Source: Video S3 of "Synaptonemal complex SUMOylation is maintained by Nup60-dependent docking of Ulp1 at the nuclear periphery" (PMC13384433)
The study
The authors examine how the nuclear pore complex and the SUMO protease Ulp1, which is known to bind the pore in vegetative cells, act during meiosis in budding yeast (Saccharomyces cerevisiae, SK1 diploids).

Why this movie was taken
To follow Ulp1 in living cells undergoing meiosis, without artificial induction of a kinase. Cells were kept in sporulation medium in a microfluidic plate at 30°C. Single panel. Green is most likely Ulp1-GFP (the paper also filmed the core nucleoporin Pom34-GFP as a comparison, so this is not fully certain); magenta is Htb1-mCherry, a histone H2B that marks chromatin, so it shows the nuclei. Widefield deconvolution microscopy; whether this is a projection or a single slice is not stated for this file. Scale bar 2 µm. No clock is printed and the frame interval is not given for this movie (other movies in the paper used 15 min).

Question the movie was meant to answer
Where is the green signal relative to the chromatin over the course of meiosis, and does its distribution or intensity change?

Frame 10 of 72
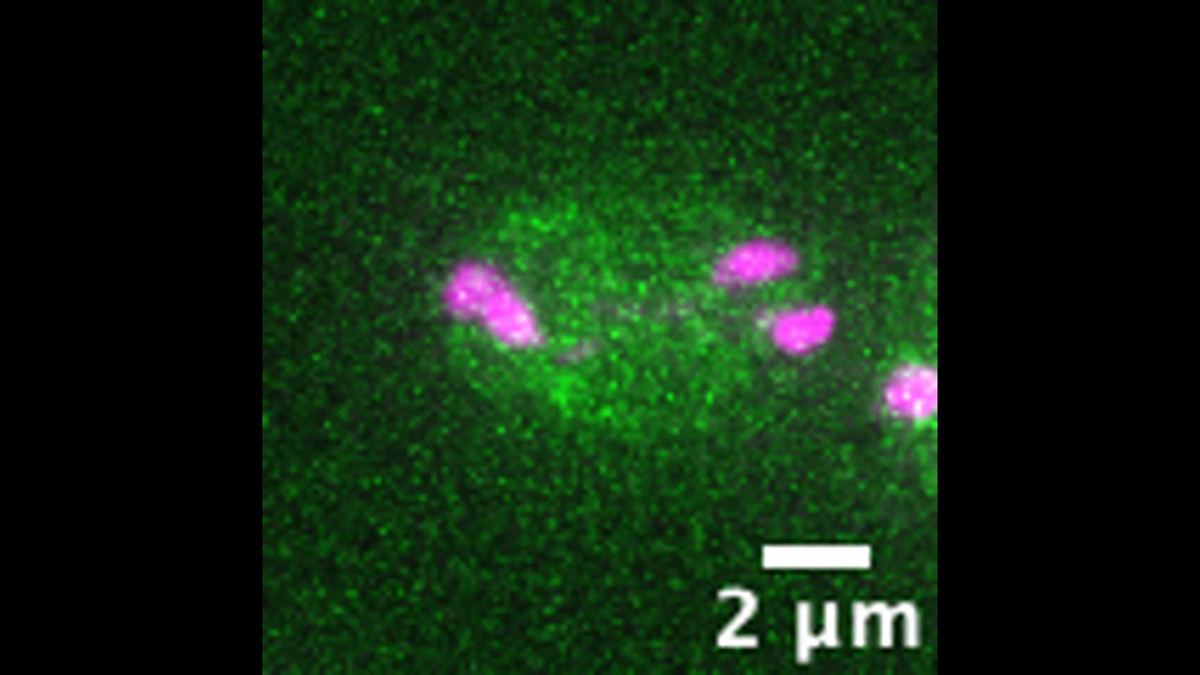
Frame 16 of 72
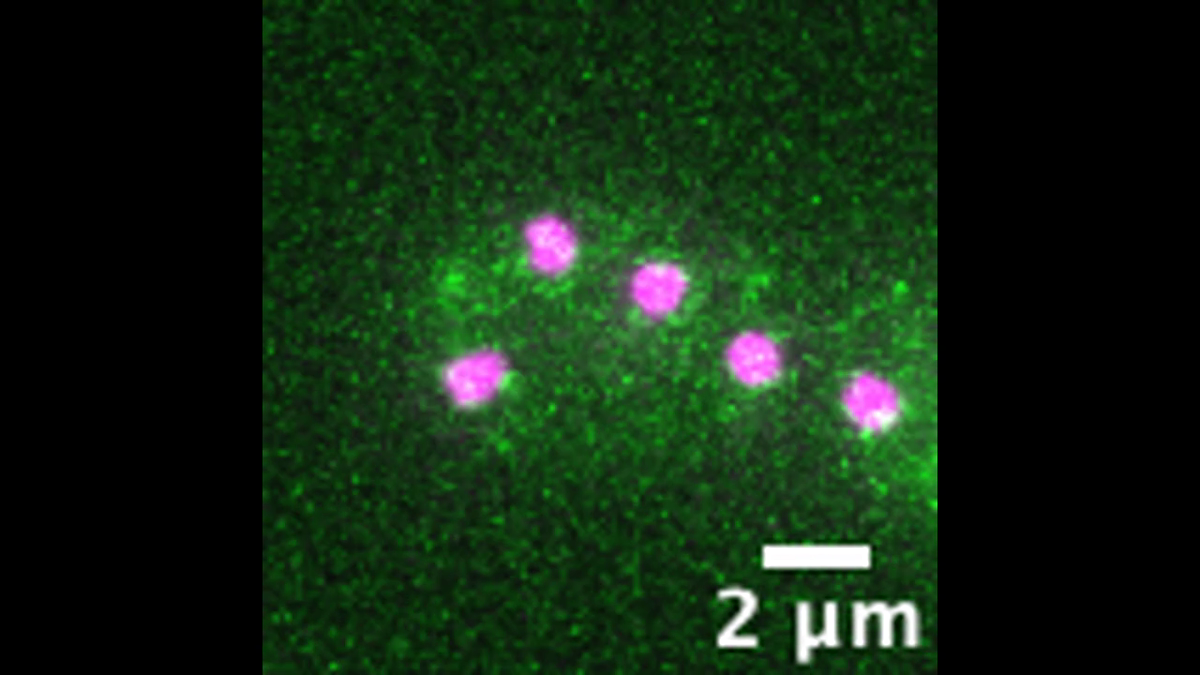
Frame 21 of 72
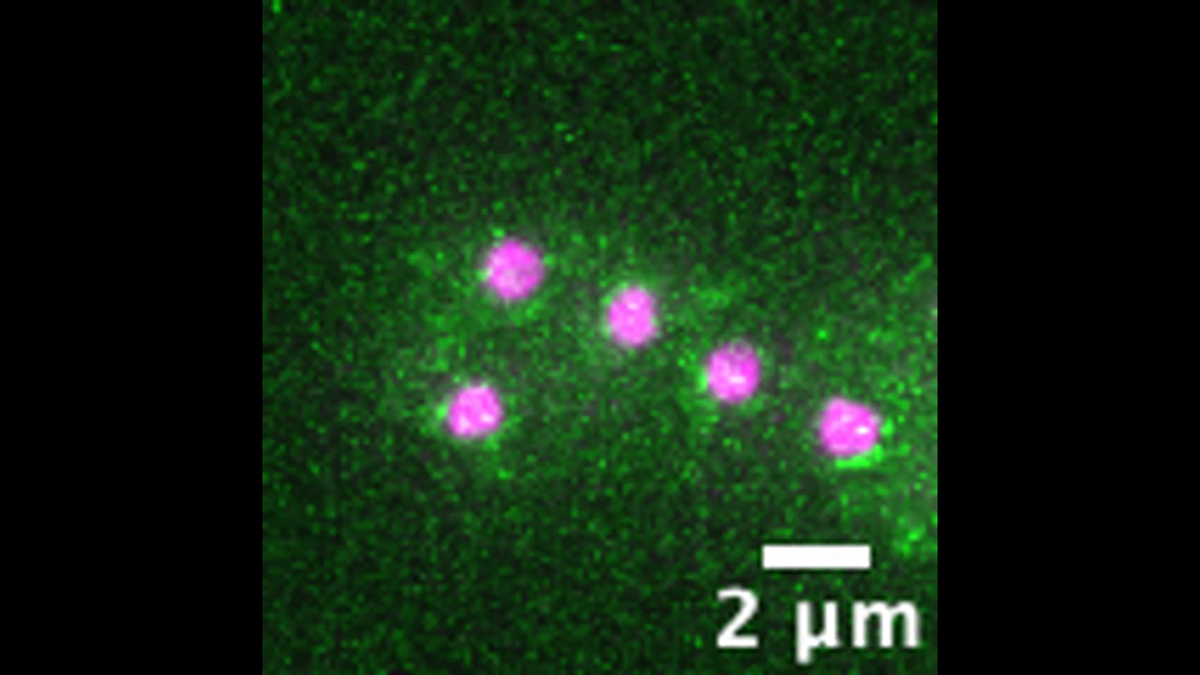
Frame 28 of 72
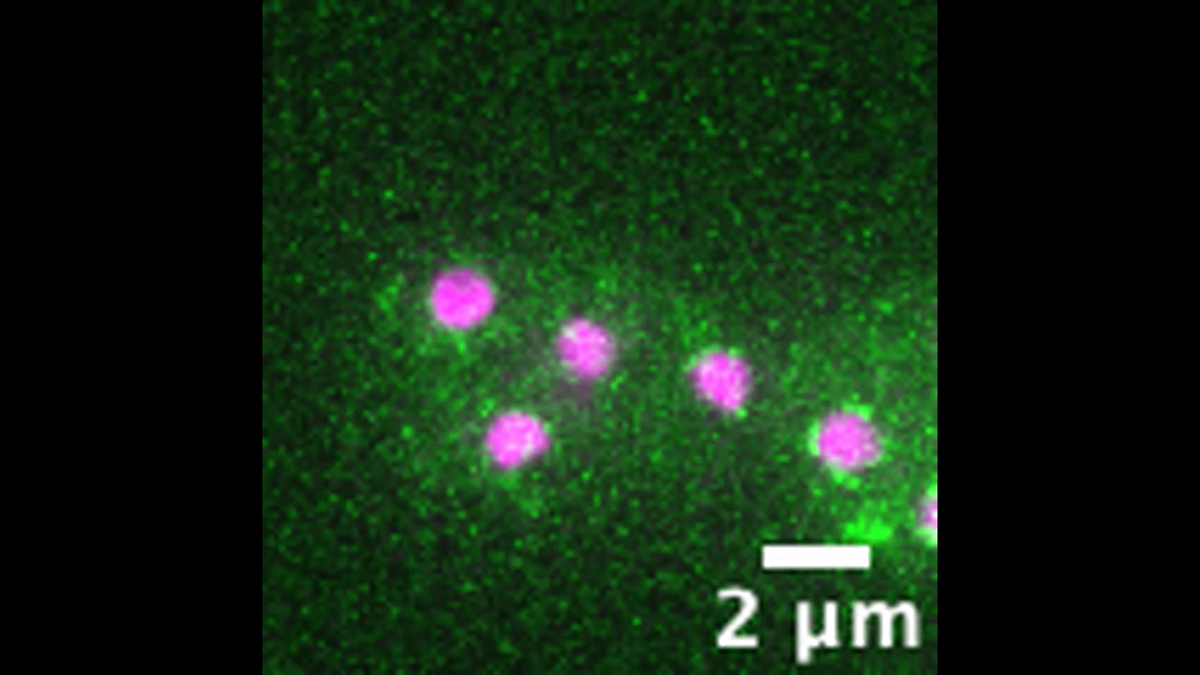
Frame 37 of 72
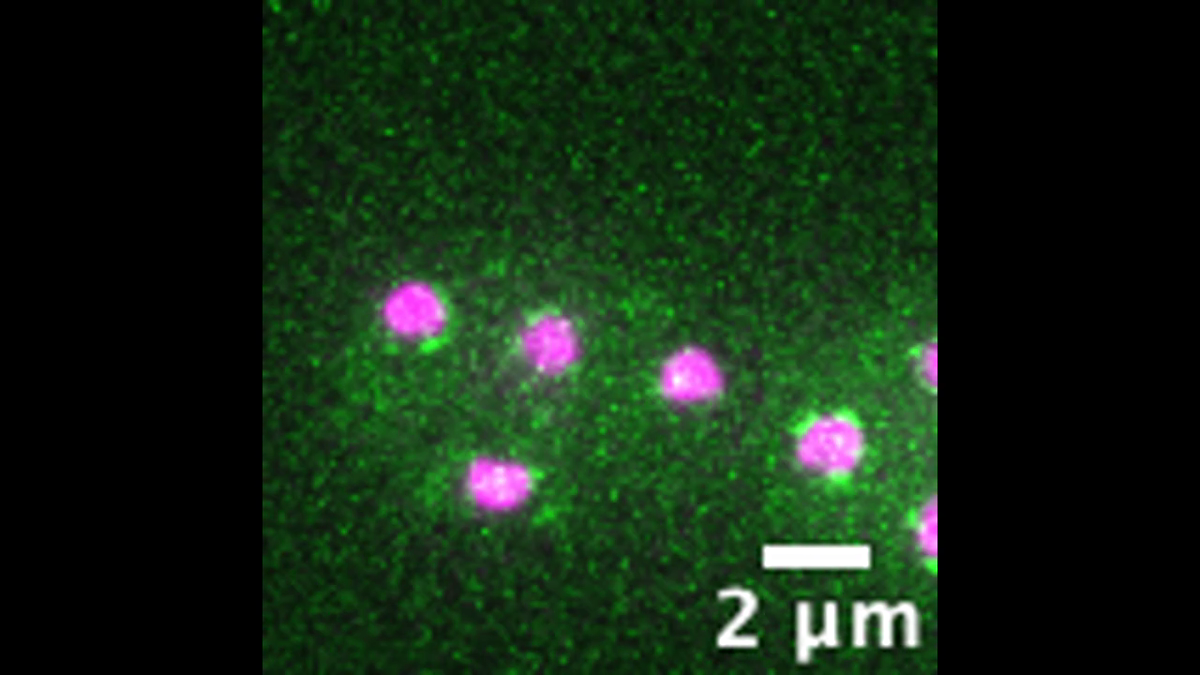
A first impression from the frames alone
The two cells may share a fixed delay between the end of meiosis II and the late brightening. Seen in frames: the neighbour brightens between frames 47 and 48, five frames before the main cell (52 to 53). It also seems to lead by about five to seven frames early on: at frames 3 to 5 it already shows paired compact Htb1 masses without a Ulp1 rim, much as the main cell does at frames 10 to 11. The delay would then be about 43 frames in both cells. Inference: the late event may be timed from meiotic exit rather than by medium, illumination or a signal between cells. This rests on two cells, and the neighbour's early stage is read from a cropped view.

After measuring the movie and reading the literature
Two yeast spore sacs brighten separately, long after meiosis
Two neighbouring yeast spore sacs each brighten suddenly in green, at different moments, about 44 to 46 frames (probably 11 hours) after their second meiotic division; two sacs cannot show a timer, and a third in another movie fits only if one of its several steps is chosen.

The test this idea needs, scoring many asci in the full field or delaying meiosis II in some of them, cannot be run on these cropped files. A fixed delay is therefore untested, and the one long comparison movie with enough time left does not clearly support it.

What is seen: two neighbouring asci brighten abruptly in green, the neighbour between frames 47 and 48 and the main cell between 52 and 53 (2 of 2 cells). Each step is confined to one cell apart from a faint halo. The distant background and the red channel stay flat, which excludes a lamp or scaling change.

The early lead is probable. The main cell is in anaphase II at frame 9. The edge-cropped neighbour goes from a rimmed nucleus at frame 1 to two touching rimless masses at frame 3. Its chromatin matches the main cell's post-meiosis-II nuclei in brightness by frame 5, and nearly in size once uncropped. Brightness at frames 3-4 alone would also fit meiosis I. Taking frame 2 or 3 as anaphase II, the delays are 44 and 45-46 frames. Fig. S3A, which appears to show this cell, implies 15 minutes per frame, so about 11 hours.

The evidence against a timer is substantial. Two cells only 75 minutes apart also fit a shared schedule in sporulation medium. The main cell has an earlier, smaller step at frame 42, with no resolved counterpart in the neighbour. In supplement-4 a Zip1-GFP cell in anaphase II near frame 28 steps at 56-57, 67 and 69. Choosing 69 gives 41 frames, but the rise at 56-57 is about as large by cell mean and gives 28. In supplement-5 the first step is at 72, about 38 frames after anaphase II, and the movie ends at once. First steps thus range from 28 to 38 frames in three cells.

The comparison does show that Ulp1-GFP is not needed for late brightening. The likeliest event is known vacuolar lysis, or a later collapse of the residual cytoplasm. King and colleagues report abrupt loss of excluded pore material with vacuolar lysis, and accumulation of free GFP. Here the ascus gains green, and with neither a vacuole marker nor an untagged control the cause is inference. Released GFP and autofluorescence cannot be separated.

The source paper's montage of this experiment ends at about frame 23, and its text and legends as read do not mention the event. What remains new is a stepwise gain of green and a rough interval in two cells. The Eastwood papers, which may contain the timing, were not opened.

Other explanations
1. Fixed timer from exit of meiosis II, about 12%. FOR: 44 and 45-46 frames in 2 of 2 cells here. AGAINST: n=2. In the Zip1-GFP cell 41 frames is obtained only by choosing the step at 69. By cell-mean green its step at 56-57 (39.2 to 46.5) is about as large as the combined 67-69 rise (41.4 to 49.6), and would give 28 frames. First steps come about 28, 33 and 38 frames after anaphase II in three cells (Zip1, main, supplement-5).
2. Common clock time in sporulation medium, with scatter, about 18%. FOR: the two cells differ by only 5 frames (about 75 min). AGAINST: the cell ahead in meiosis brightens first, but with two cells that order arises half the time by chance. Not separable: this movie's start in medium is not given.
3. Signal between cells, about 4%. FOR: adjacent, neighbour first. AGAINST: no rise in the main cell at frames 48-52. Not excluded.
4. Illumination, scaling or splice, about 1%. AGAINST: steps in one cell at a time, flat top background and red. A medium change acting on each cell at a different moment is unlikely but was not tested.
Separate question, what glows: free or unquenched GFP, or green autofluorescence of dying cytoplasm. Not separable without an untagged control.

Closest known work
Nearest opened: PMC6711709 (King 2019, eLife; passages). Excluded nuclear pore material disappears abruptly several hours after the divisions, coincident with vacuolar lysis (Nup170-GFP, n=141 cells); free GFP accumulates. Same: late abrupt event in single yeast asci after meiosis II. Differs: loss of signal aligned to lysis, not gain; no anaphase II-to-lysis interval in the passages read. What is left as new: stepwise, whole-ascus gain of green and its interval from anaphase II, in very few cells.
PMC9754704 (King 2022, J Cell Biol; passages): excluded compartment degraded in gamete maturation; Ulp1 left as an open question.
PMC13720134 (opened, searched terms absent).
PMC2743993 (abstract opening only): dityrosine layer holds soluble proteins in spores.
Eastwood 2012, Eastwood & Meneghini 2015: cited in PMC6711709, not opened; they may hold the timing.

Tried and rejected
Global lamp or scaling jump: rejected. Neighbour in meiosis I at frames 3-5: unlikely, not excluded, cropped view. Ulp1-specific rise: not required, since Zip1-GFP cells also step. The fixed delay as a cross-movie result: withdrawn, because the supplement-4 cell has several comparable steps. Neighbour frames 26-28 or 43 as counterpart of the main cell's frame-42 step: undecided. Not run: scoring the edge-cropped neighbours in supplements 4 and 5, which were not staged. Cannot be run: full-field scoring of many asci, delaying meiosis II, vacuole marker, untagged control. Literature searches 17, 24, 25, 32, 33, 37 and 38 found no published interval.

